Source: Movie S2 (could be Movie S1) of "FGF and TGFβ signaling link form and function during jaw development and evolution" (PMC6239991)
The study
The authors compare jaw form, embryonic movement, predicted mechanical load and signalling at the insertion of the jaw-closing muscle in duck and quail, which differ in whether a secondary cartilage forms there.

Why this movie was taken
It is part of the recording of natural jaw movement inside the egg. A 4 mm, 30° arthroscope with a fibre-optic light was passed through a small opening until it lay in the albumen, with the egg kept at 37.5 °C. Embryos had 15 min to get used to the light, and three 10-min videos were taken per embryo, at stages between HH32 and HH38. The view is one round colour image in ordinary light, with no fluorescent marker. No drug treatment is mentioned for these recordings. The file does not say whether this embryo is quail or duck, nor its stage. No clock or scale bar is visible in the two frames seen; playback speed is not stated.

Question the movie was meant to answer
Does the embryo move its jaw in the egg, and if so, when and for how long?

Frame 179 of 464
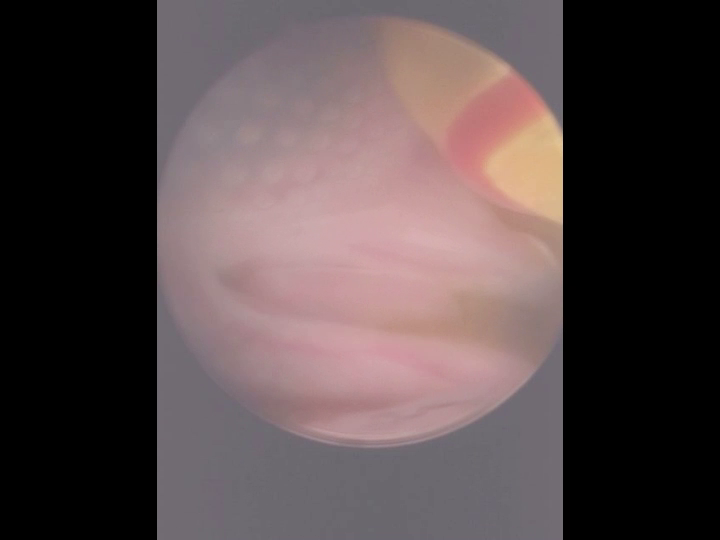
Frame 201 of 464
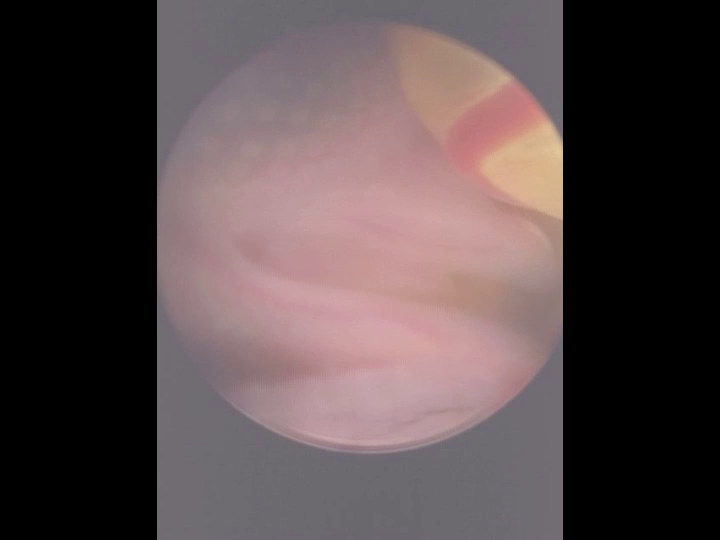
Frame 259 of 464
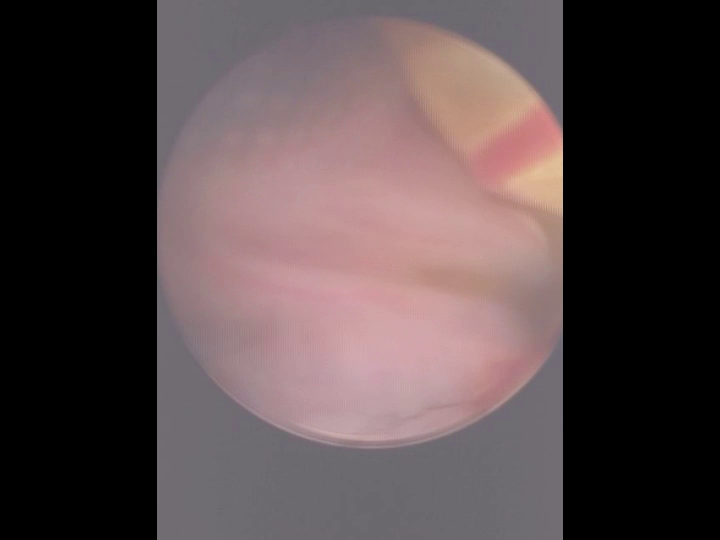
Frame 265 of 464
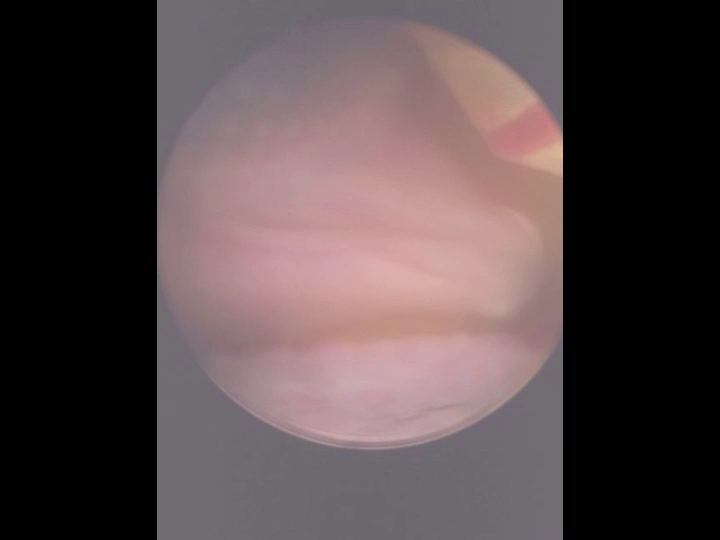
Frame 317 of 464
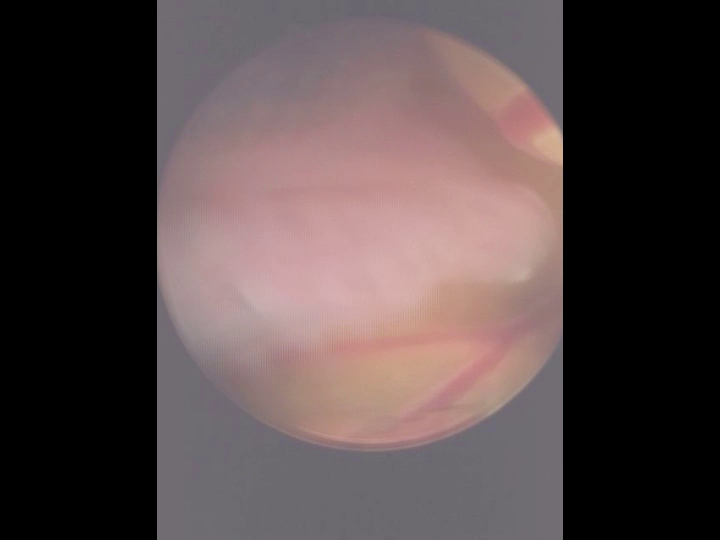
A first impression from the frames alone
Jaw narrowing coincides with two limb strokes but not with an earlier similar one. Seen: the gape is smaller at 212 and 252-259, when the limb is pressed in, and larger at 225-239, when it is drawn back. At 101-108 a comparable inward stroke leaves the gape open. Inference: jaw and limb motor circuits may sometimes fire together, or the limb pushes the jaw only at certain angles. The two readings matter differently: an adductor contraction pulls on its insertion, while an external push closes the jaw without that pull. With only three strokes, chance coincidence is possible.

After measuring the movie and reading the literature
One jaw closure coincides with a limb rise
In one embryo filmed in its egg, only one of three limb strokes comes with a clear narrowing of the mouth, another narrowing may largely be a change of view as the whole head moves, and the film cannot show whether limb and jaw are linked.

The cause of the jaw narrowing cannot be tested in this clip. It shows one embryo and three limb strokes with the mouth open, and there is no muscle recording or limb restraint. It is probably the quail clip, since Fig. 2A-B looks like the same view mirrored (inference).

The first reader saw narrowing in two strokes and not in an earlier one. In the image this is partly right. The gap between tracked points on the two jaws falls from 67 px at frame 190 to 51.5 at 207, recovers to 64, and falls to 42 by 255.

Only the last fall is secure. In the middle stroke the whole head rises and the edge of the endoscope field shifts. Distances between skin papillae, which should be fixed, shrink by 16-25%, as much as the jaw gap (23%). Fixed distances nearer the jaw shrink only 0-9%, so some real jaw movement is likely, but its size is unknown. In the third event the gap falls 35%, against 3-21% for papilla pairs and 0-5% for the other tracked pairs. That closing is real.

The earlier stroke is not a clean exception. The mouth was slowly opening, stalled or dipped slightly (49 to 43 px), then opened to 71 px as the limb left. Its gap at 108 is smaller than at 207. The view-change control failed there. So clear narrowing accompanies 1 of 3 strokes, with 1 undecided and 1 showing a small dip.

A limb push is unlikely for the last step of the closure: at 262-264 the mouth shuts as a brown gap opens between limb and jaw. Sampled later frames show the mouth closed with the limb apart, and it is closed at the start of the clip. In the duck movie the jaw closes with no limb seen. A push during the partial closing at 240-258, while the limb was up, is not excluded.

Joint firing of jaw and limb circuits is also not excluded. In 190-232 gape follows limb height at r=0.96, but head height does as well, and limb and head correlate at 0.98. Synchronised cranial and spinal activity in embryos is known, so coupling would be a new case of a known kind.

The source paper scores jaw activity, not limb timing; its supplements add nothing on this. I rate the finding low. Many bouts, with limb, head and jaw tracked from a fixed viewpoint, would decide it.

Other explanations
(1) Jaw and limb motor circuits firing together, about 25%. For: 1 of 3 strokes with clear closing, 1 undecided; best correlation 0.96 with limb leading by 0-2 frames in 190-232. Against: head height correlates equally; stroke 1 has only a small dip amid opening; too few events.
(2) Limb pushing the lower jaw, about 10% for frames 196-258, under 5% for the last step at 262-264. For: limb and jaw overlap in projection at 203-210 and 250-261, and the partial closing at 240-258 happens while the limb is up, so a push there is not excluded. Against: a dark cleft remains near the jaw base; overlap near the tip at 150-195 occurs with the mouth wide; the last step occurs as the limb and jaw part.
(3) View change alone. About 40% for stroke 2, since papilla spacing falls as much as the gap; against, distances nearer the jaw fall 0-9%. Under 5% for 232-264. Not testable for stroke 1.
(4) Chance overlap, not excluded with three strokes.
These overlap and do not sum to one.

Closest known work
Nearest opened: PMC6239991, the same recordings with jaw activity scored; what is left is the limb and head timing within a bout, for which this clip gives three strokes. PMC3625830 (opened in passages): spontaneous activity synchronised across cranial and spinal motoneurons in chick and rodent embryos; supports joint activity in kind, but it is electrical and optical, with no jaw kinematics, and reports that correlation of brainstem and spinal cord declines with age (in the passage on E14 mouse). PMC2700958 (passages): late chick leg muscle patterns, no jaw measure seen. PMC8548802 (passages): whole-embryo movement rates, body parts not separated. PMC9286559 (abstract only): human fetuses open the mouth before hand contact, the opposite sign. No limb-to-jaw timing study in bird embryos was found in eight searches; classic chick papers could not be opened.

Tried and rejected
Olive-band width: jumped between structures. Structure-tensor angle: noisy and missed the visible opening. Line-fit gap at fixed corner distance: invalid in stroke 1. Kept: raw gap and gap over corner distance, which register the visible opening at 78-127 and the closing at 232-255. Fixed-distance control added: weakens stroke 2, leaves the third event standing, fails for stroke 1. Near-duplicate frames 95, 189, 282, 376 do not explain the events. Lag analysis cannot separate limb from head. My first draft called the limb-push reading not supported; that holds only for the last step at 262-264, so the verdict is now 'cannot tell'.

